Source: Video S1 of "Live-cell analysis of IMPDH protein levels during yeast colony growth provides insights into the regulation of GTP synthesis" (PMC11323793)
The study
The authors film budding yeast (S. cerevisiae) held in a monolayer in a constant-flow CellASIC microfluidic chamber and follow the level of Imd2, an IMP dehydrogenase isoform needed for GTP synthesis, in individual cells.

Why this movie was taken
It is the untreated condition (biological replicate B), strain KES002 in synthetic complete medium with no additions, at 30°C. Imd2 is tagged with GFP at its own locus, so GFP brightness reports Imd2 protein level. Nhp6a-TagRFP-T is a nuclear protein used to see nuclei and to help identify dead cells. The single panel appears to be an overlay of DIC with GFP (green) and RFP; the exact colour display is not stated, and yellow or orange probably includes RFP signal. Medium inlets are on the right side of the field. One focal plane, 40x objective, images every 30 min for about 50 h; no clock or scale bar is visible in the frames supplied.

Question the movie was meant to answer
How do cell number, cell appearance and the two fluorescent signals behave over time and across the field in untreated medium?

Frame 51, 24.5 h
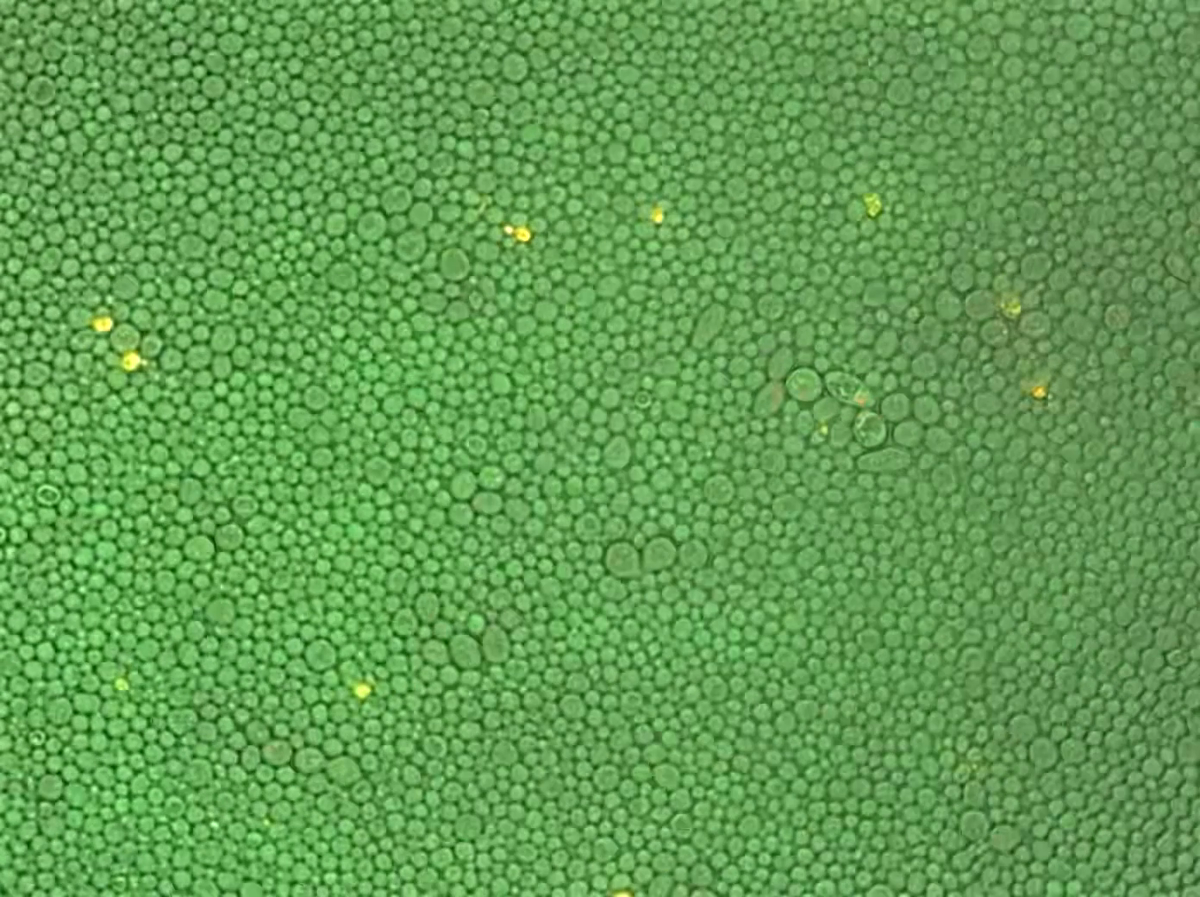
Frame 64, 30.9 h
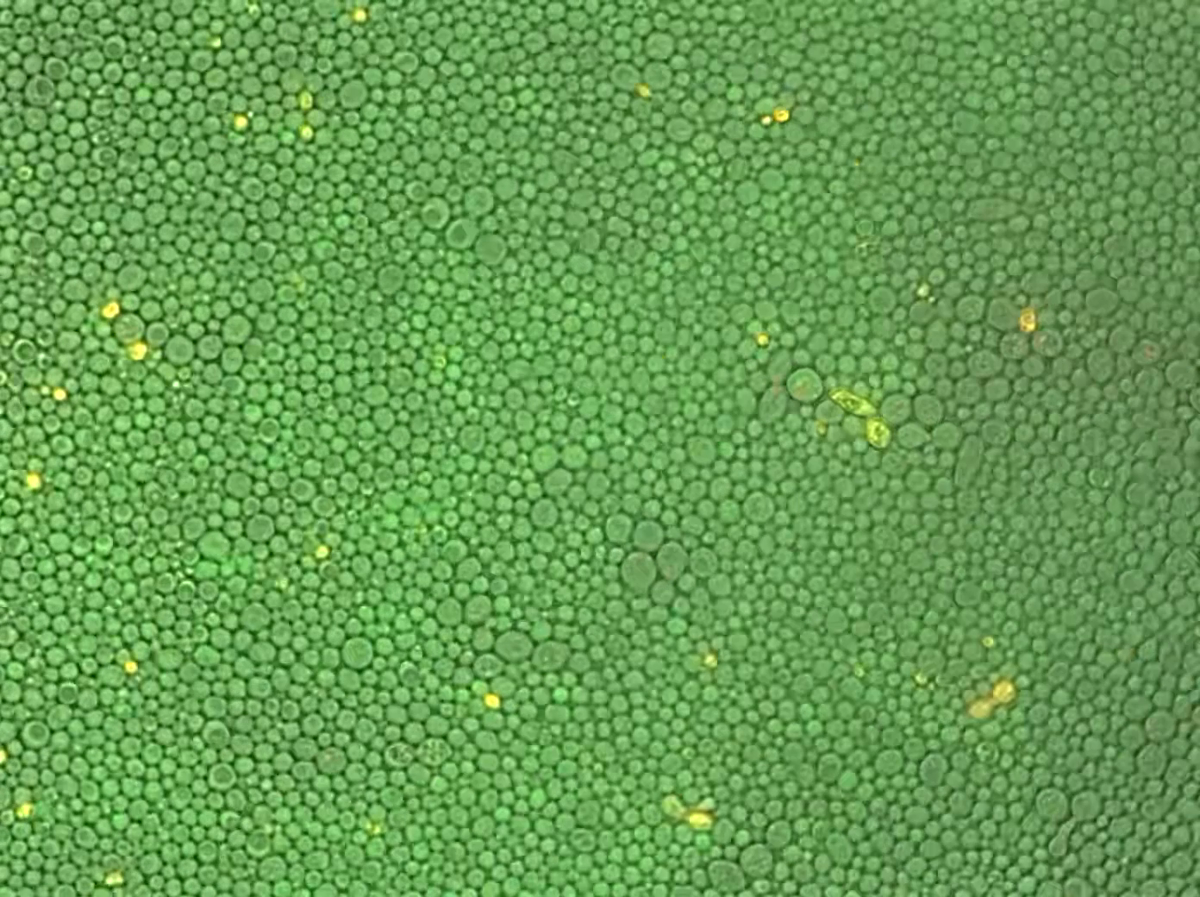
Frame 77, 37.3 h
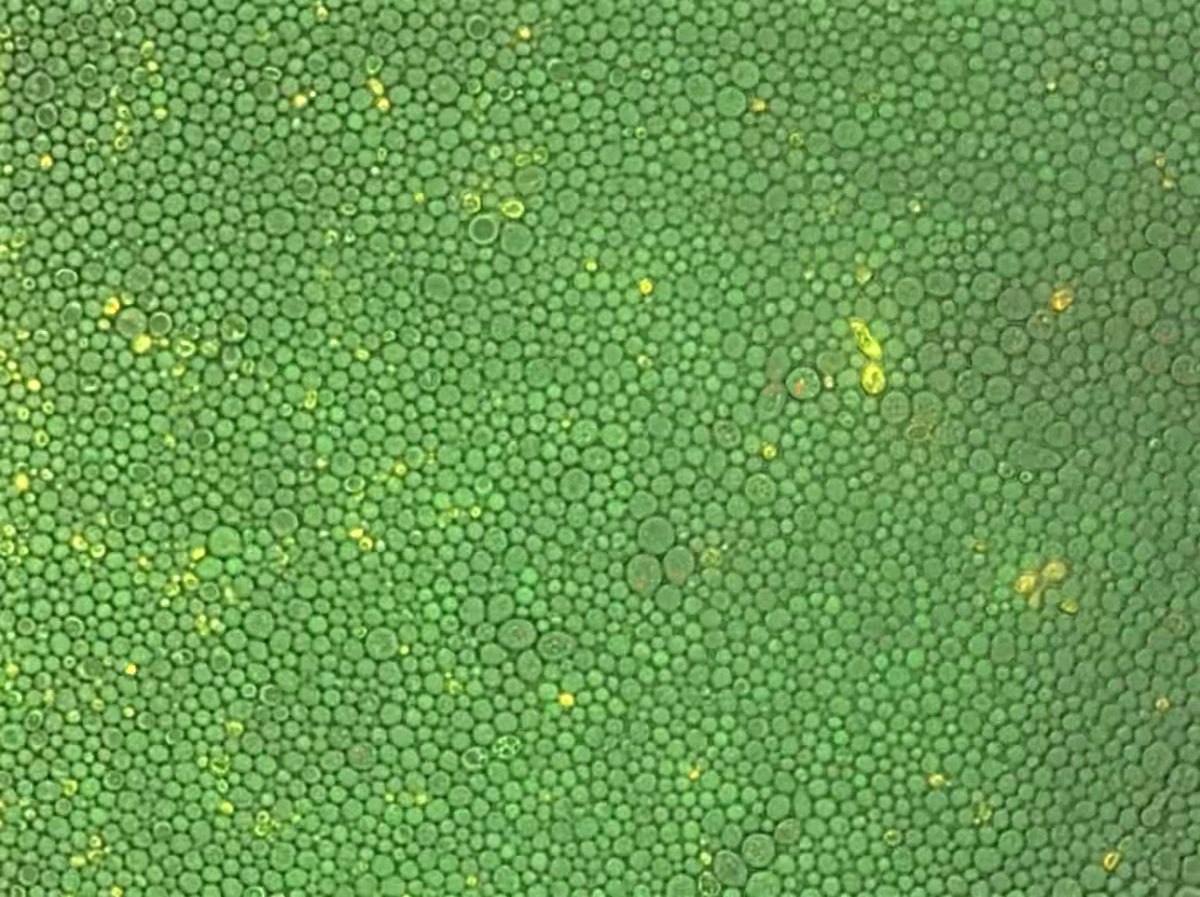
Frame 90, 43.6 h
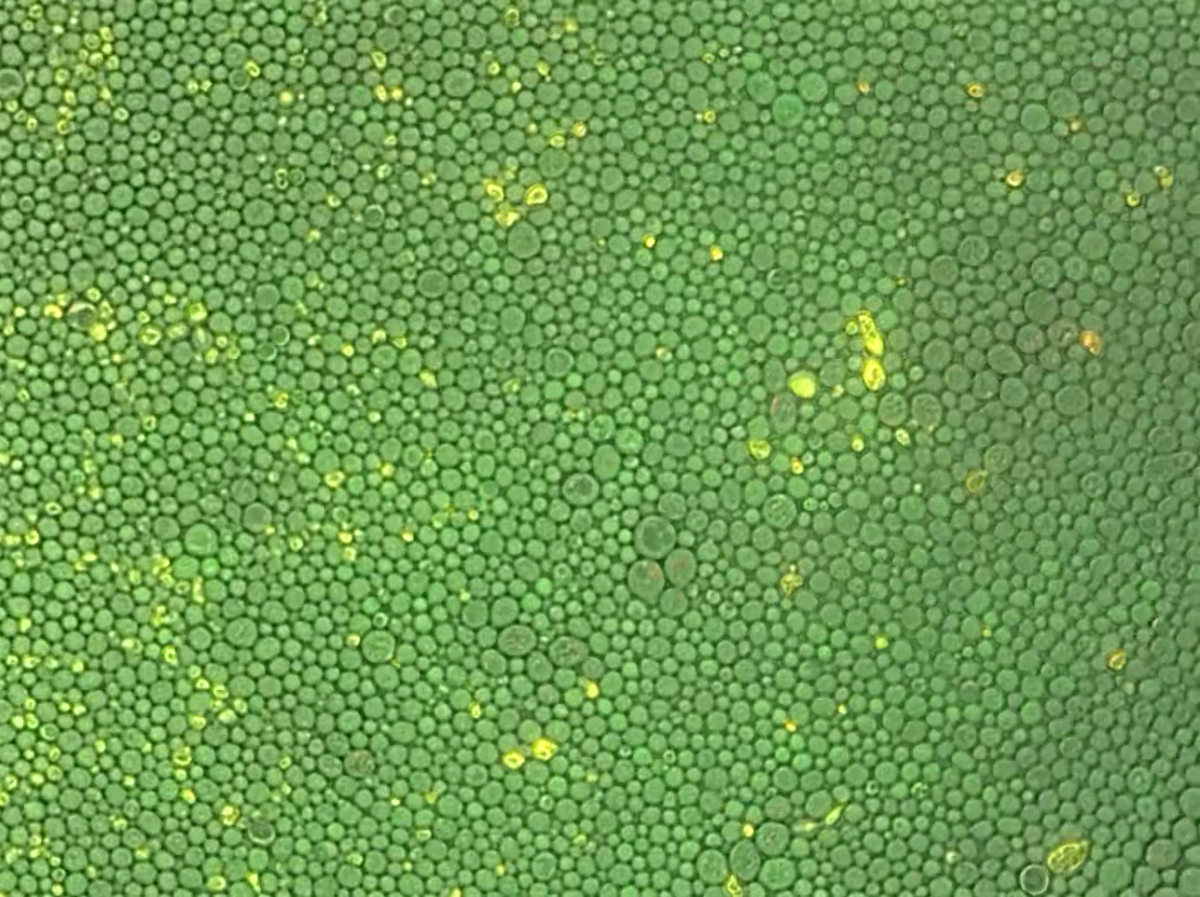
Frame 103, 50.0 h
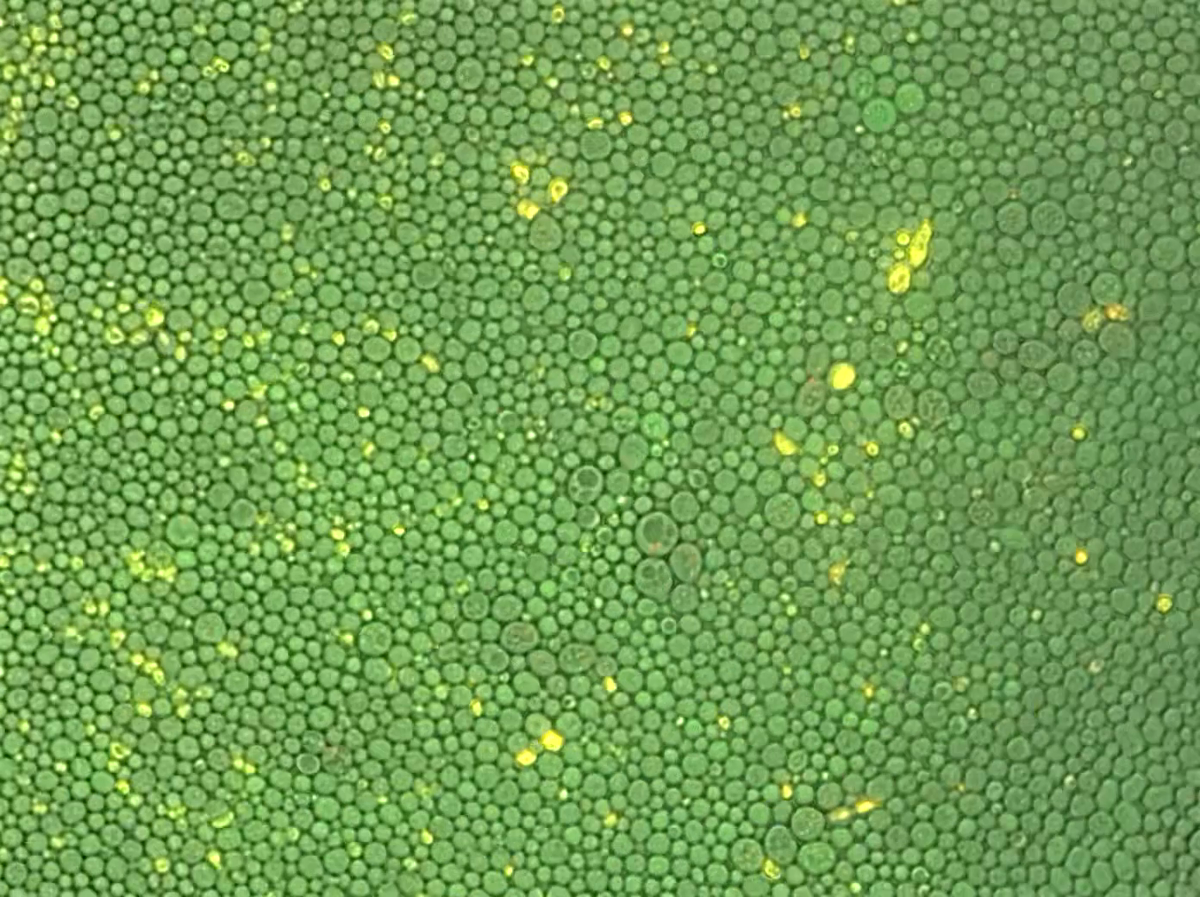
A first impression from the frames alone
Deaths form streaks and chains rather than random points. Seen: beside the dying pair present since about 19 h, rimmed cells appear on its inlet-facing side from about 32-35 h. By 39-50 h the dying cells form a row roughly along the flow axis. A second oblique chain forms from 32.8 h. The tissue between looks healthy. The sheet's expansion, from the landmarks, is almost entirely along the flow axis, which would draw one lineage into a streak. Inference: streaks may be kin groups that inherited a predisposition to die. They may instead reflect death spreading between contacts through leaked contents, or a narrow stagnant flow lane.

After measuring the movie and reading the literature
Yeast deaths cluster slightly, no streaks shown
In a crowded yeast sheet dying cells look as if they line up in rows, but in 19 frames from three movies rows were no fuller than scattered deaths would give, except in one frame; nearby cells did tend to die around the same time in this movie, for reasons not tested.

Two limits come first. Lineages were not traced, so kinship is untested. The power control planted two or more horizontal streaks, so one single row, or an oblique chain, is not excluded.

The first reader saw dying yeast forming a row toward the inlets and an oblique chain below. By eye this is partly so. Two cells turn yellow at about 17-18 h on either side of an enlarged cell, and from frame 66 further rimmed and yellow cells appear on its inlet side. At frame 90 that box holds 16 dead cells against 0-11 in bands down the same side, but it was chosen because it looked rich.

Do such rows exceed scattered deaths under the same gradient? I relabelled deaths at random among detected cells while keeping the gradient. The fullest strip at any angle exceeded chance in 0 of 19 frames from three movies; the fullest horizontal strip in 1 of 19 (main frame 97, 8 vs 5.8, p=0.017, uncorrected). Planted horizontal streaks were detected 63-100% of the time by the horizontal test, but 12-87% by the any-angle test.

Some results go against independent deaths. In main, near pairs are in excess in a few frames (48 vs 35 within 32 px at frame 80; within 60 px at frames 64 and 68), but not at frames 90 or 103, and replicate A shows a late deficit. Pairs within 150 px lean along the flow axis in three early main frames. Most clearly, in main, neighbours die closer in time than shuffled times predict: 8.4 vs 10.9 frames over 226 pairs within 70 px, with a similar effect within 30 px. That range suggests a shared region rather than contact, but vertical position was not controlled. Guanine shows it modestly; replicate A does not.

Contagion has weak support. Loose linking put 156 of 312 new deaths within 34 px of a dead cell against 110.5 expected. Incomplete linking can inflate this; stricter criteria left 40 vs 29.6 at 24-36 px and no significant excess at 16-24 px, with mixed signs in the other movies. Deaths near widely spaced cells were in excess in replicate A and guanine, but not here.

The source paper reports the distal gradient and suggests poorer nutrient access, and describes a large cell with dying buds. Passages from two other opened papers concern regional patterns only. I read the streaks as mostly visual grouping under a known gradient. What remains is local synchrony in one movie, of unknown cause.

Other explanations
1. Kin groups drawn into streaks (about 15%, untested: no lineage was traced). For: two early groups, the old pair and one near the field centre, lie beside enlarged cells by eye; the authors describe dying buds of one large cell. New deaths lie near widely spaced cells, a proxy for large ones, in replicate A (27 vs 16.4, z=2.9) and guanine (16 vs 9.2, z=2.4). Against: in this movie the same test shows nothing (19 vs 16.7, z=0.6), and there is no streak excess.

2. Spread between contacts by leaked contents (about 7%; mechanism untested). For: with loose linking, new deaths within 34 px of a dead cell were 156 vs 110.5 of 312 in main (z=5.9), 189 vs 160.8 of 357 in replicate A (z=3.3) and 164 vs 161.8 of 315 in guanine (z=0.3; guanine <48 px, z=2.3). Against: per-frame linking of dead cells was 64-91%, so false new deaths can inflate this. Strict criteria in main leave 25 vs 20.5 at 16-24 px (z=1.1), 40 vs 29.6 at 24-36 px (z=2.2) and 37 vs 33.7 at 36-50 px. Replicate A: 37 vs 26.9 (z=2.2), 41 vs 35.9, then a deficit, 23 vs 33.8 (z=-2.1). Guanine: 17 vs 18.5, 20 vs 20.2, 25 vs 16.3 (z=2.4). A further 17, 17 and 13 events lay under 16 px with no expectation computed. By eye, cells beside the pair die only about 14 h later.

3. Stagnant flow lane (about 5%; flow not measured). For: the rich band and synchrony out to 70 px. Against: horizontal excess in 1 of 19 frames.

4. Detection artefact (about 3% as the whole cause): ring cells split into two peaks, or bud plus mother. Peaks were merged at 14-16 px; dim rimmed cells were partly missed.

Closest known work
PMC11323793 (source, opened in passages): nearest; same movie, distal gradient of dead cells, dying buds of one large cell; no spatial statistics in the passages read. PMC12432192 (opened, passages only): review of death in structured yeast communities; dying cells concentrate in the colony centre; no kin streaks in a monolayer in what I read. PMC6624017 (opened, passages only): yeast monolayers with nutrient gradients and distal cells that stop growing; no death streaks in what I read. PMC6039982 (not opened, abstract only): pedigree correlations in toxin-exposed human cells. Left as new: only the local synchrony of deaths, seen clearly in 1 of 3 movies, cause unknown.

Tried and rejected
A check failed on an import; a check gave no output (presumably timed out) and was redone in checks. The big-cell columns of a check are void because the size estimate saturated; spacing was used as a proxy in a check. The z=5.9 proximity result was not accepted because it shrank under stricter criteria. Lineage back to 18 h was not traced: the sheet moved and grew too much at frames 28-36 to follow by eye. No further test was run after the first submission because the call budget was spent. P values are uncorrected for many frames, radii and movies.

